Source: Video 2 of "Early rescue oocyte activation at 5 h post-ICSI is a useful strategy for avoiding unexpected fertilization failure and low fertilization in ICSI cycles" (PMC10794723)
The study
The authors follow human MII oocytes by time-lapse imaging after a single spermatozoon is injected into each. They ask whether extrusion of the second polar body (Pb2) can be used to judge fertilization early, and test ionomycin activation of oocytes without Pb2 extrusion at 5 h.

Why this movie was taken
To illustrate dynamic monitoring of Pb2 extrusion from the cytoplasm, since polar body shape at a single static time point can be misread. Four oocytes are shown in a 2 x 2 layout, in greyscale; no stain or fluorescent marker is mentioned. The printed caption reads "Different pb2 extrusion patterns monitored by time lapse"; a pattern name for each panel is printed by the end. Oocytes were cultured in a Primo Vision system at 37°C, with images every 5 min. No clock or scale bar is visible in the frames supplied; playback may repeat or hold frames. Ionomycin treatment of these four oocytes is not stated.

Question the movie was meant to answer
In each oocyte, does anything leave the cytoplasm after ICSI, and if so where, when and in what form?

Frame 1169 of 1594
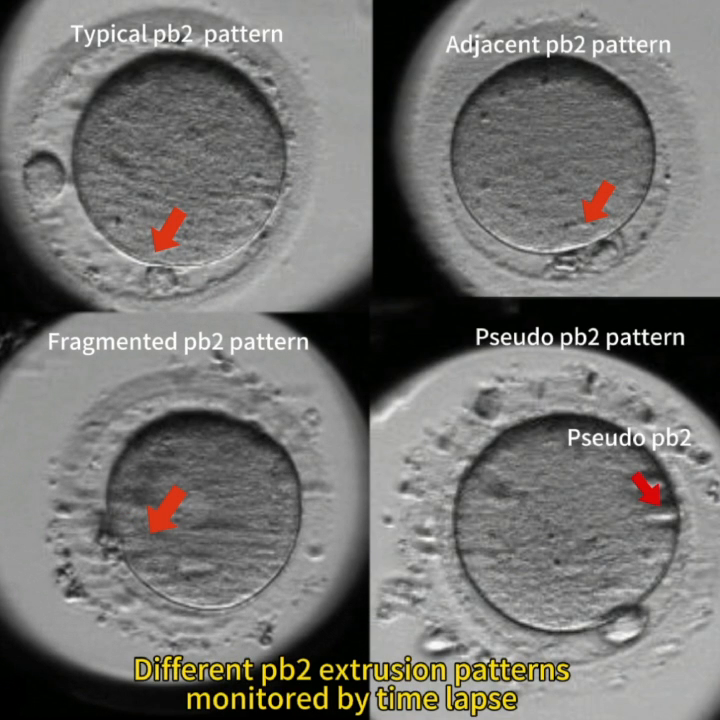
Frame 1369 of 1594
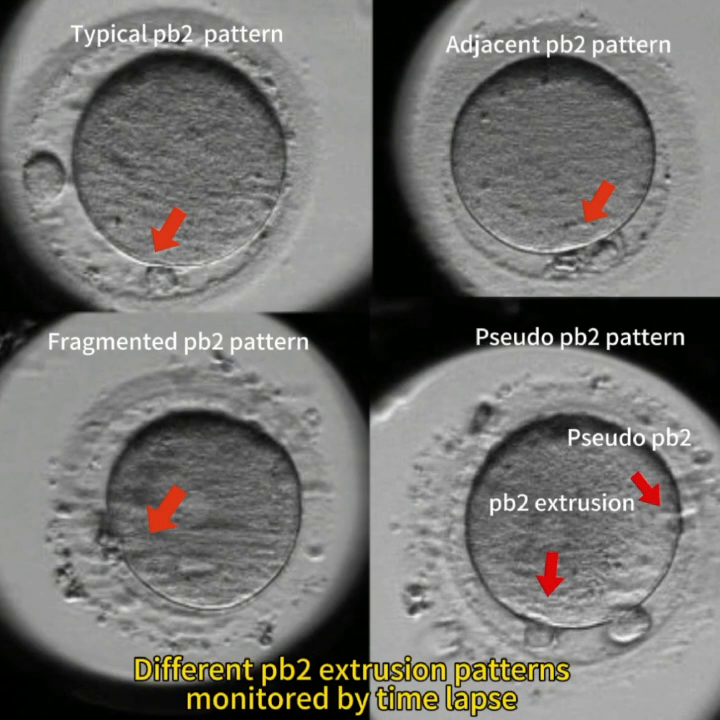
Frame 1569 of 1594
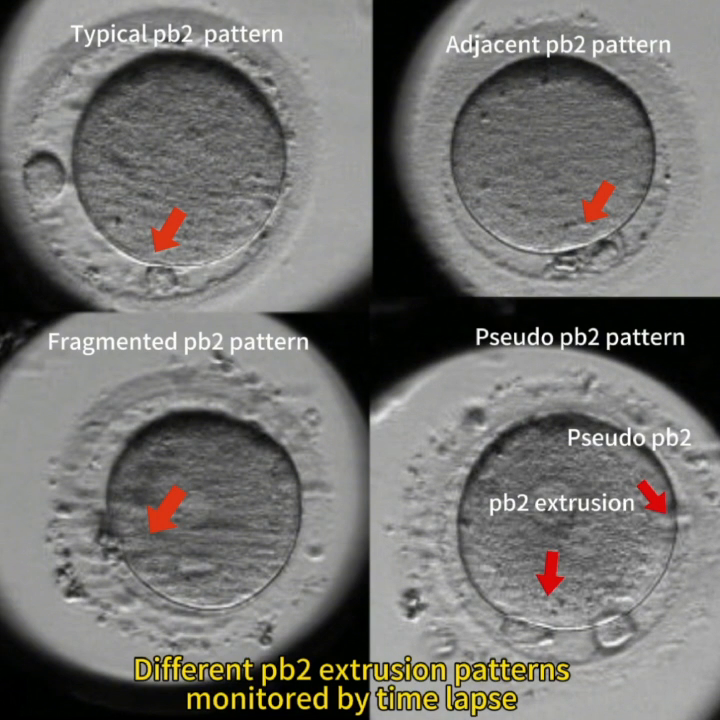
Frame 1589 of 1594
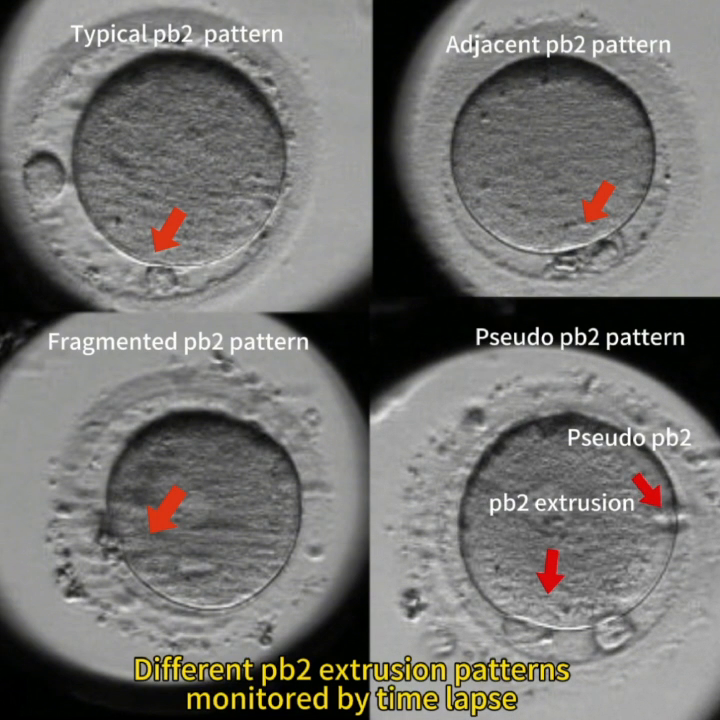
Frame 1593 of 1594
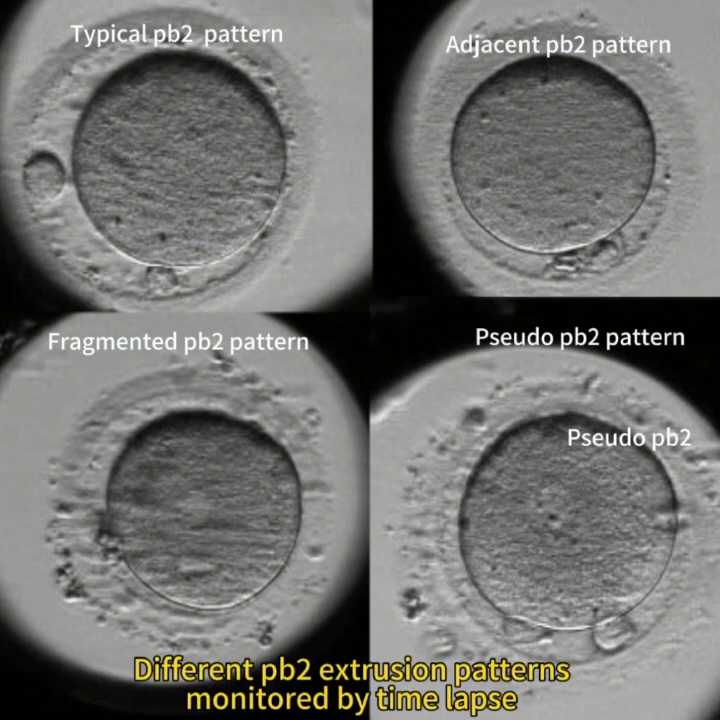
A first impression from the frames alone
True Pb2 is first seen beside Pb1 and ends up clearly apart from it, so its final position may not mark the spindle site. Seen: a rounded outline lies just inside the egg margin beside the first polar body (1229-1274). By 1320 a small squarish body sits outside the cortex, very roughly 30-40 degrees along the margin from Pb1, and it stays there. Pb1 and the pseudo-Pb2 streak barely move in the image plane, so simple in-plane turning does not explain the shift. Established: the meiosis II spindle sets the extrusion site. Inference: the egg may roll out of plane under a Pb1 held by the zona, the bulge may travel along the cortex during anaphase, or the first outline and the later body may be different structures, for example an aborted bulge followed by true extrusion elsewhere. If separation can arise after emergence, the 'adjacent' and 'typical' (separated) patterns may partly reflect later movement.

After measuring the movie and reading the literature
Second polar body sweeps past the first
In one of six filmed human eggs, the newly forming second polar body moved across the face of the egg past the motionless first polar body, so a single flat image could show the two as either touching or clearly apart; what moved it was not tested.

What could not be tested comes first. Telling turning of the egg from sliding of the second polar body (Pb2) needs several focal planes, surface marks and a spindle image; this movie has none. One available test, flow in the half of the egg away from the first polar body (Pb1), showed no consistent movement, which speaks against a whole-egg roll, though text and arrows hide part of it.

The observation is real. In the lower-right egg, 1 of 6 eggs examined, the rounded outline beside Pb1 and the later squarish body join in one continuous track from about frame 1252 to 1330. A fainter disturbance on the other side of Pb1 from 1222 suggests that the full apparent sweep is about 70-80 degrees; the clear part alone is about 45-50. Pb1 and zona debris stay put, so drift, dish turning and splicing are excluded. The final separation is about 42-45 degrees.

The path is close to a straight chord perpendicular to the Pb1 axis (hand-picked centres, not blind). That is what a circle around Pb1 looks like from the side. Granules on the Pb1 side drift the same way from about frame 1275. The favoured reading, about 55%, is that surface and ooplasm on that side turn about an axis near Pb1 and carry Pb2, so the true angle may hardly change. Several measurements count against it: the still far half, no forward granule motion at 1252-1273 when Pb2 has begun to move, granules drifting on to about 1400 after Pb2 has nearly stopped, low match scores, and weak polar-ring slopes. Sliding over a still surface keeps about 30%.

Elsewhere, the typical egg's Pb2 shifts about 25-35 degrees along the rim while a nearby granule drifts the other way. The ionomycin-treated egg in Video 1 shows a shift of about 20 degrees, by eye. Two eggs show little shift and one is unresolvable. So the sweep past Pb1 is a single case.

The reader's caution is partly supported: final position relative to Pb1 and zona is not the position at emergence in this egg's image. Whether it still marks the spindle site on the egg surface, and whether the paper's pattern names would change, is untested; the adjacent egg barely shifts.

The source paper displays the movement, with its arrow following the body, but does not describe it. The nearest paper I opened reports cortical rotation in rhesus zygotes. What remains as new is one measured human example during Pb2 formation; older human time-lapse work was unreadable, so I rate it a new case of a known kind.

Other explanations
1. Pb2 or bulge slides over, or swings against, a still surface: about 30%. For: far half still; timing mismatches with granules; in the typical egg a near-rim granule drifts opposite to Pb2. Against: Pb1-side granules here drift with Pb2. 
2. Local streaming on the Pb1 side rather than whole-egg roll: not separable from the lead and included in its 55%; the still far half favours it over whole-egg roll. 
3. Two structures (aborted bulge, then true extrusion elsewhere): about 8%. For: the faint outline at 1222-1250 is not securely linked. Against: continuous track from about 1252 to the final body. 
4. Edge of Pb1 or debris out of focus: about 3%. Against: Pb1 keeps its own closed outline. 
5. Drift, dish turning or splice: about 1%. Against: zona and Pb1 fixed; the large frame jump is at 1537, after the event. 
Remaining 3%: unspecified.

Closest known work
Nearest opened: PMC6814755, rhesus zygote time-lapse: 'cortical rotation' first toward the meiosis II spindle region and then back after IVF insemination, and later membrane flow rotating both polar bodies into the cleavage furrow. Same: surface turning displaces landmarks in primate eggs. Left as new: a human egg, Pb2 passing a fixed Pb1 while it forms, with the path measured (1 of 6 eggs). 
PMC11989818 (opened): 282 human ICSI zygotes; 'amoeboid' Pb2 that moves and changes shape; no angular path in the passages read. 
PMC13221487 (opened): locates Pb2 by 11-plane time-lapse and notes static images miss polar body movements; no such path in the passages read. 
PMC3179692 (opened): mouse spindle rotation and cap protrusion at Pb2 extrusion; not travel across the egg. 
PMC11645447 (opened): human spindle-to-Pb1 angle varies, with denudation named as a factor. 
PMC8448345 and PMC8713988: abstracts only. Payne 1997 (seen in a reference list) could not be read and may contain similar footage.

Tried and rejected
In-plane turning of the whole specimen: rejected. Automatic granule linking: too noisy. Polar-ring slope fits for cytoplasm: at best 0.9-1.0 deg/frame (lower region, 1252-1300), near 0 elsewhere in the lower and left regions, and little better than the zero-motion score because fixed shading dominates; this does not support strong co-rotation and went against a rigid in-plane turn. Texture decorrelation: dips at 1252-1300 in the lower middle (0.39-0.41) but the static zona also varies, so not used. Egg fit wrong at frame 1180, so the first eight fits were replaced. A check ended in an error after the cytoplasm results; its zona/Pb1 flow controls and the printed path geometry were never produced.

